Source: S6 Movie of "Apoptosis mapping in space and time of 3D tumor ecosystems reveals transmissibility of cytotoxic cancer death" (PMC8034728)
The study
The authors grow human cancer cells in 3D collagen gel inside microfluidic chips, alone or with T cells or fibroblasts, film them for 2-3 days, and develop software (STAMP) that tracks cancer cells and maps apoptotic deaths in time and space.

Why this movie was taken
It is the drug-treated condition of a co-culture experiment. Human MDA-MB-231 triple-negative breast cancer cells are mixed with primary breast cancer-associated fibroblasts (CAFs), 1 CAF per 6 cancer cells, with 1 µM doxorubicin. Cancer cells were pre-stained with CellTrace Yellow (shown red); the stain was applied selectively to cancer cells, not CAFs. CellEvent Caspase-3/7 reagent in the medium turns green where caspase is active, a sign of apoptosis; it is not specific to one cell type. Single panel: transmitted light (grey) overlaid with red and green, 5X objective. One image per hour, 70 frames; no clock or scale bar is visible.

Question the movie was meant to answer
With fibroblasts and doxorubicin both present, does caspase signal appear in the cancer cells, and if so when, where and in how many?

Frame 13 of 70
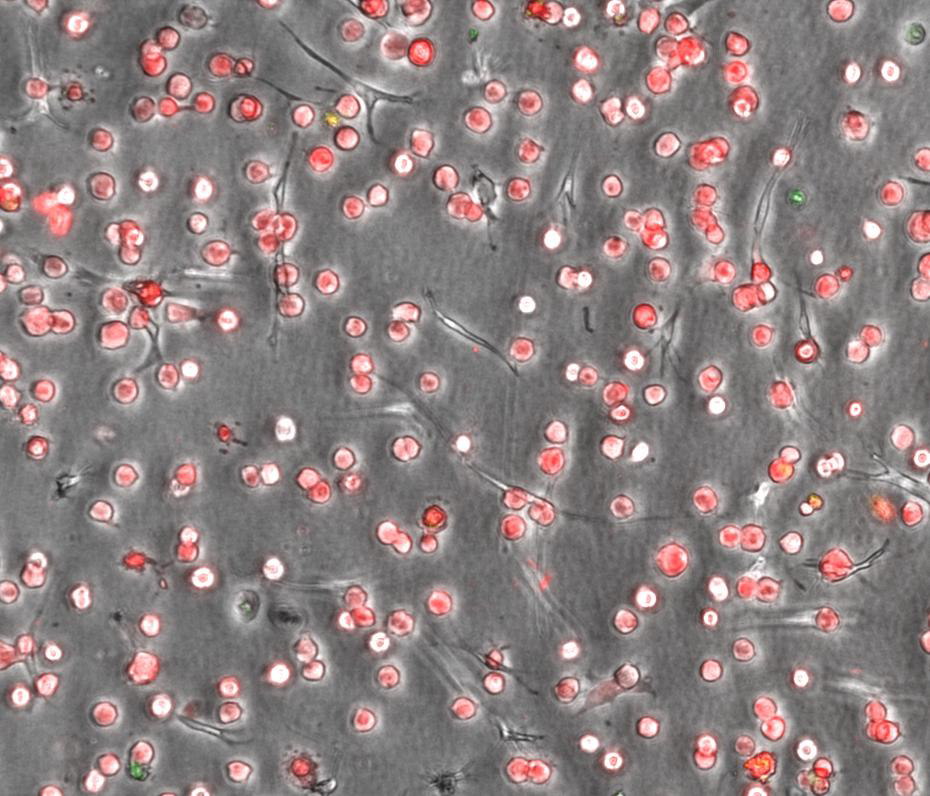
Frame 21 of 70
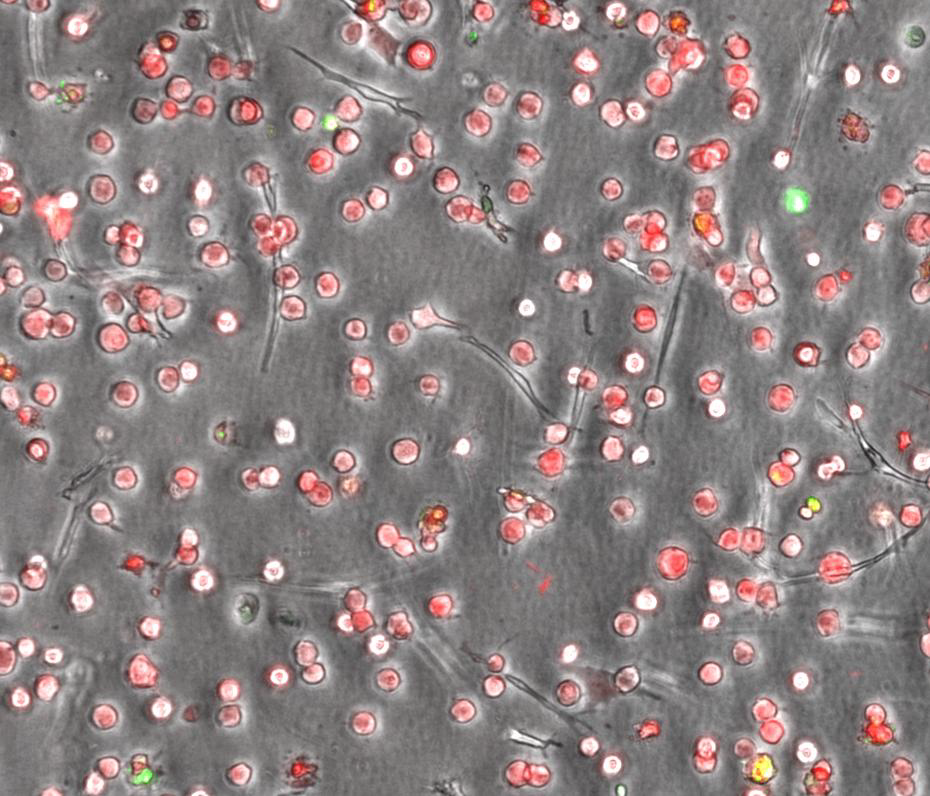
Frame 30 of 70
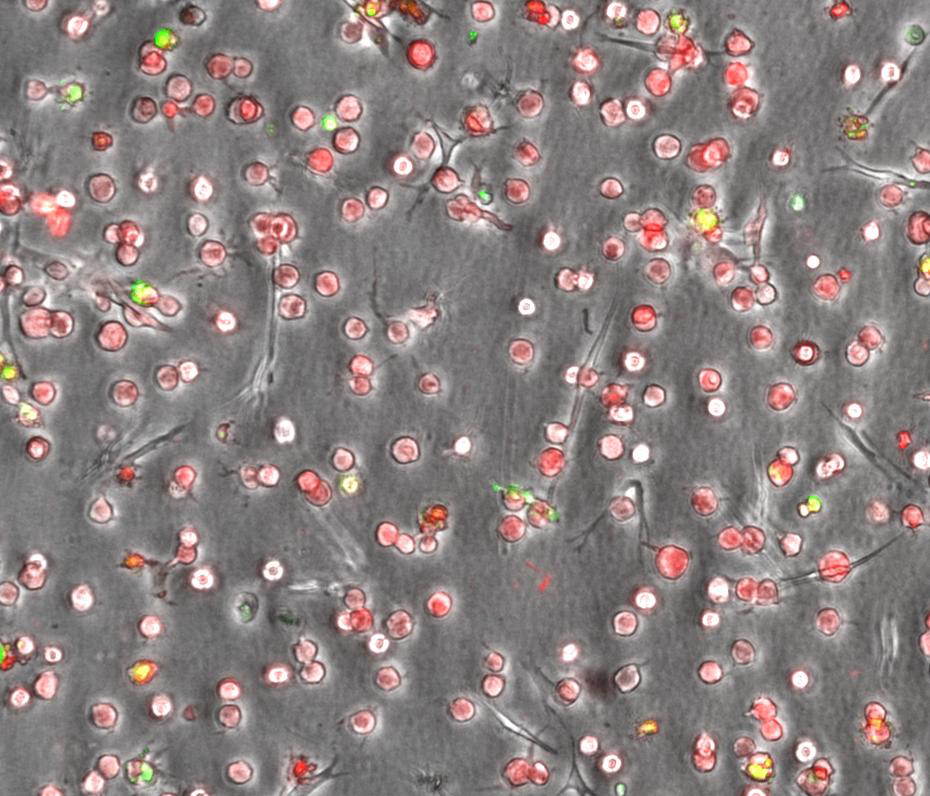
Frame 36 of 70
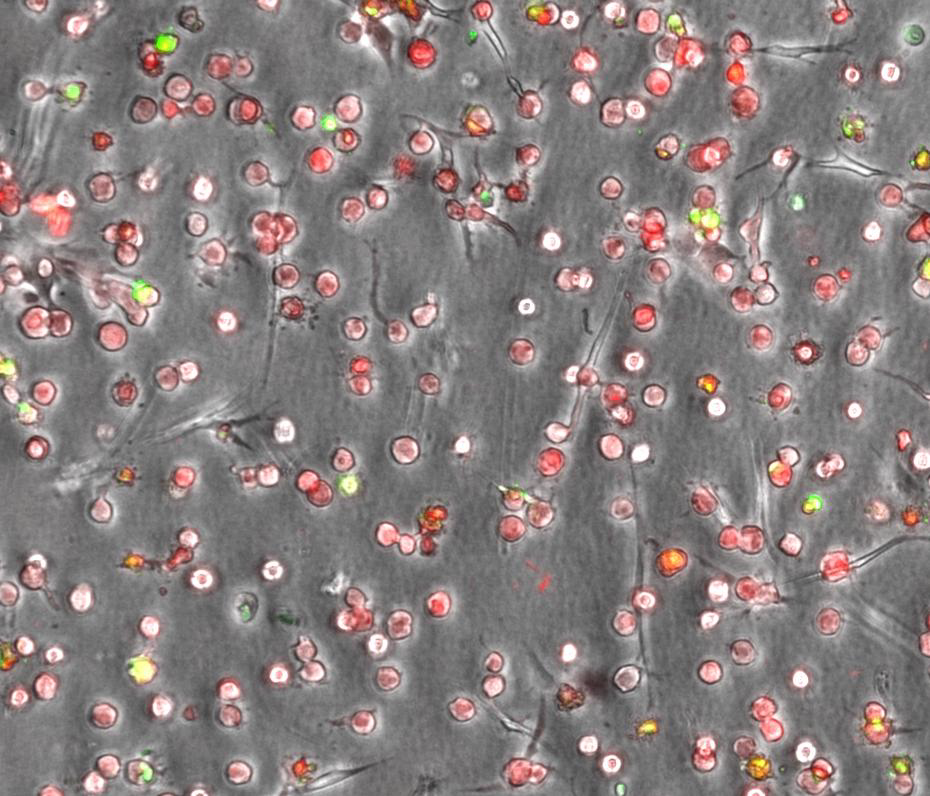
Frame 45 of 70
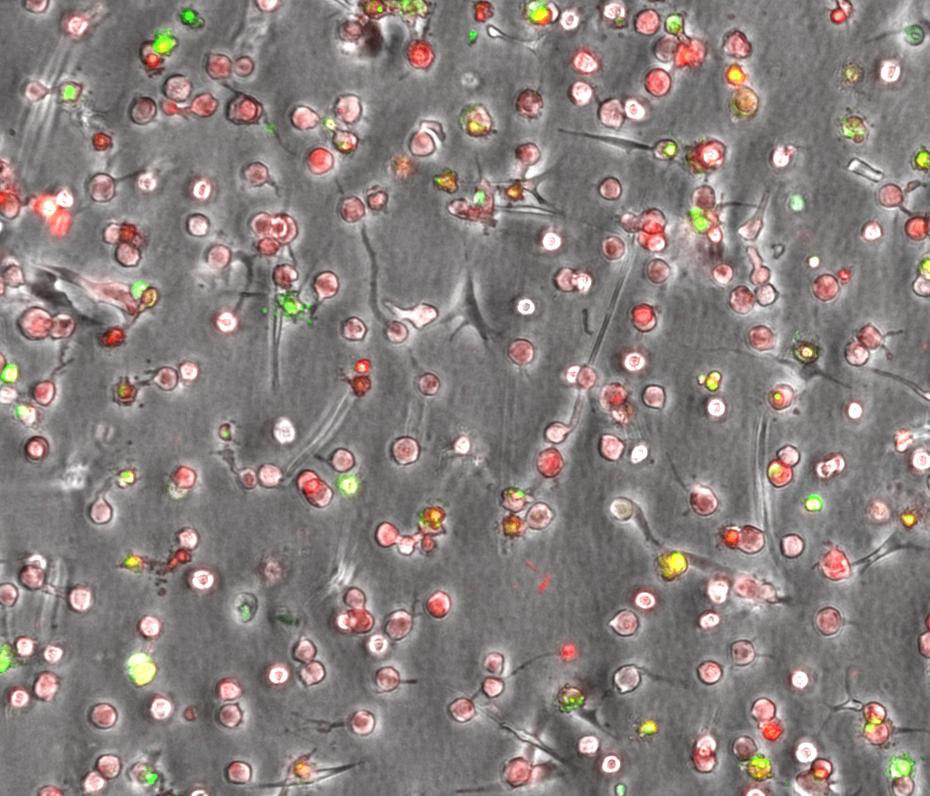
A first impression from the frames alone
Confined caspase spot sits in an outwardly round cancer cell for about 40 hours before collapse. Seen: a compact double-positive spot is evident at one side of this cell by about frame 8-10 and stays through frame 50-51 while the cell keeps a round outline. The cell turns ragged at frames 52-54 and strongly caspase-positive by about frame 66. Known: once executioner caspases activate, signal usually fills the cell and the cell collapses within hours. Inference: the spot could be an engulfed apoptotic body, a neighbour that invaded and died inside (entosis), or sustained sublethal caspase activity. The notes describe delayed signal after collapse, not this reverse order. A small dead cell lying above or below in the gel would look the same at 5X.

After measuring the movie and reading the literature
Death-signal spot inside an intact-looking cancer cell
In one breast cancer cell, a confined patch of death-enzyme signal stayed within the round outline for about two days before the outline collapsed; a second dying cell or fragment inside or on top of it is the likeliest cause, but this was not proved.

What cannot be decided comes first. A single 5X plane cannot say whether a signal lies inside a cell or above it, and no membrane, lysosome or second dye is present. Internalisation, the identity of the spot and the cause of the later collapse are all untested. Everything below concerns one cell.

In these gels a dying cancer cell often shrinks and turns ragged, then lights up with the caspase reporter later. The first reader picked a cell that seemed to reverse that order: the larger member of a pair at (781,471), next to a cell that collapses at frames 4-7.

The order is confirmed in projection. Green excess passes 25 grey levels at frame 3 and is there in 49 of the first 51 frames, while 95% of red cells at frame 4 lie below 13.6. The outline stays smooth to frame 51, turns dark and ragged at 52-54, and green fills the disc by about frame 60-65. The signal lasts about 49 hours before collapse.

Two features suggest two bodies. The spot moves from right of centre to left by frame 22 while the cell hardly moves, staying within 0.78 of the radius. By eye, frames 1-5 show two overlapping discs that become one outline, and the collapsed remains have a green-bearing part and a red-only part.

Other measurements pull the other way. Red dye is 1.7-2.0 times the median, but 7-15% of isolated cells match it and a neighbour is partly included. Spot and cell steps do not agree consistently, even reversing sign in y. From frame 20 about 38-50% of the disc exceeds threshold, so 'compact' is only partly right. I therefore give two bodies 0.65, split almost evenly between inside and stacked, and leave one cell with confined caspase activity at 0.2.

The full sequence was found in 1 of 26 candidate tracks and in 0 of 3 other testable movies. Looser spots occur in the round cell at (440,609) of this movie, and in one cell each of S5 and S1, both without drug. These are not rates.

The paper does not discuss such cells; Figs 5 and 6C plot this condition only as populations. S2 Fig was not available among the listed files. STAMP averages green around each red cell, so overlaps might mis-time deaths, which I did not test. Engulfment by doxorubicin-treated breast cancer cells is known, as are cell-in-cell structures. This is an unresolved example and a caution about counting; a confocal stack would decide.

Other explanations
1. Stacking above or below in the gel, 0.32 (part of the 0.65). For: widefield 5X, thick gel, overlap seen at (815,778). Against: the spot moves but stays within 0.78 of the radius for frames 8-51; adherent cells could do this. The reader's refuter (spot fixed in gel while cell shifts) is not met before frame 22, but is untestable afterwards: spot and cell are then both nearly still.
2. One cell with sustained local sublethal caspase activity, 0.2. For: low green elsewhere, later whole-cell signal, dye content within the range of isolated cells. Against: the cleaved reporter binds DNA (established knowledge), so signal should fill the cell's own nucleus; the early two discs. A laterally placed nucleus is not excluded.
3. Doxorubicin, dye fluorescence or autofluorescent debris, 0.1. For: weak at frame 3. Against: GFP cube 470/40 and 525/50 is poor for doxorubicin emission (established knowledge); confined spots also occur without drug in S1 and S5. Not tested spectrally.
4. Other, including a mitotic or multinucleate cell dying in parts, 0.05.
5. Noise, drift, codec: rejected as sources of the signal, though codec limits shape.

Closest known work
Nearest opened: PMC9632905. Doxorubicin-treated senescent MCF-7 breast cancer cells engulf and digest neighbours. Same: breast cancer, doxorubicin, one cell inside another. Differs: TP53 wild-type, plated cells, confocal, imaged days after 24 h of drug, internalisation shown. Left as new here: at most one unresolved example in MDA-MB-231 in 3D collagen, with caspase timing and from hour 3, too early for senescence (inference).
PMC8534218 (opened): review of cell-in-cell types; cites MDA-MB-231 cells cannibalising mesenchymal stem cells, and doxorubicin-senescent cells engulfing neighbours. No matching caspase time course in the passages read.
PMC3409234 (opened): LIP-expressing MDA-MB-468 cells engulf live neighbours, with cell death; forced expression.
PMC4609350 (abstract only): cell-in-cell events with cleaved caspase-3 staining in fixed tumours.
PMC13687027 and PMC12407553 (abstracts only): sublethal executioner caspase activity in fly and mouse tissue, relevant to rival 2.

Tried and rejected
Wrong first object: the cell at (435,510) collapses at frames 10-14. Jitter: frame shifts up to about 5.6 px early; movement survives reference to debris. Attachment by step correlation: 0.68 in a check, but against debris 0.51 (x) and 0.13 (y) at one frame, 0.34 and -0.46 at three frames; dropped. Double dye as proof of two cells: dropped, since rank is 0.85-0.93 and the circle includes part of the neighbour. Confined-spot search: 15 tracks in main, 6 in S5, 3 in S2, 2 in S1; most were already shrunken or ragged cells, so no rate or comparison of conditions is claimed. The detector split the target into two tracks and can miss others. Origin from the frame 4-7 neighbour: unlikely on timing.

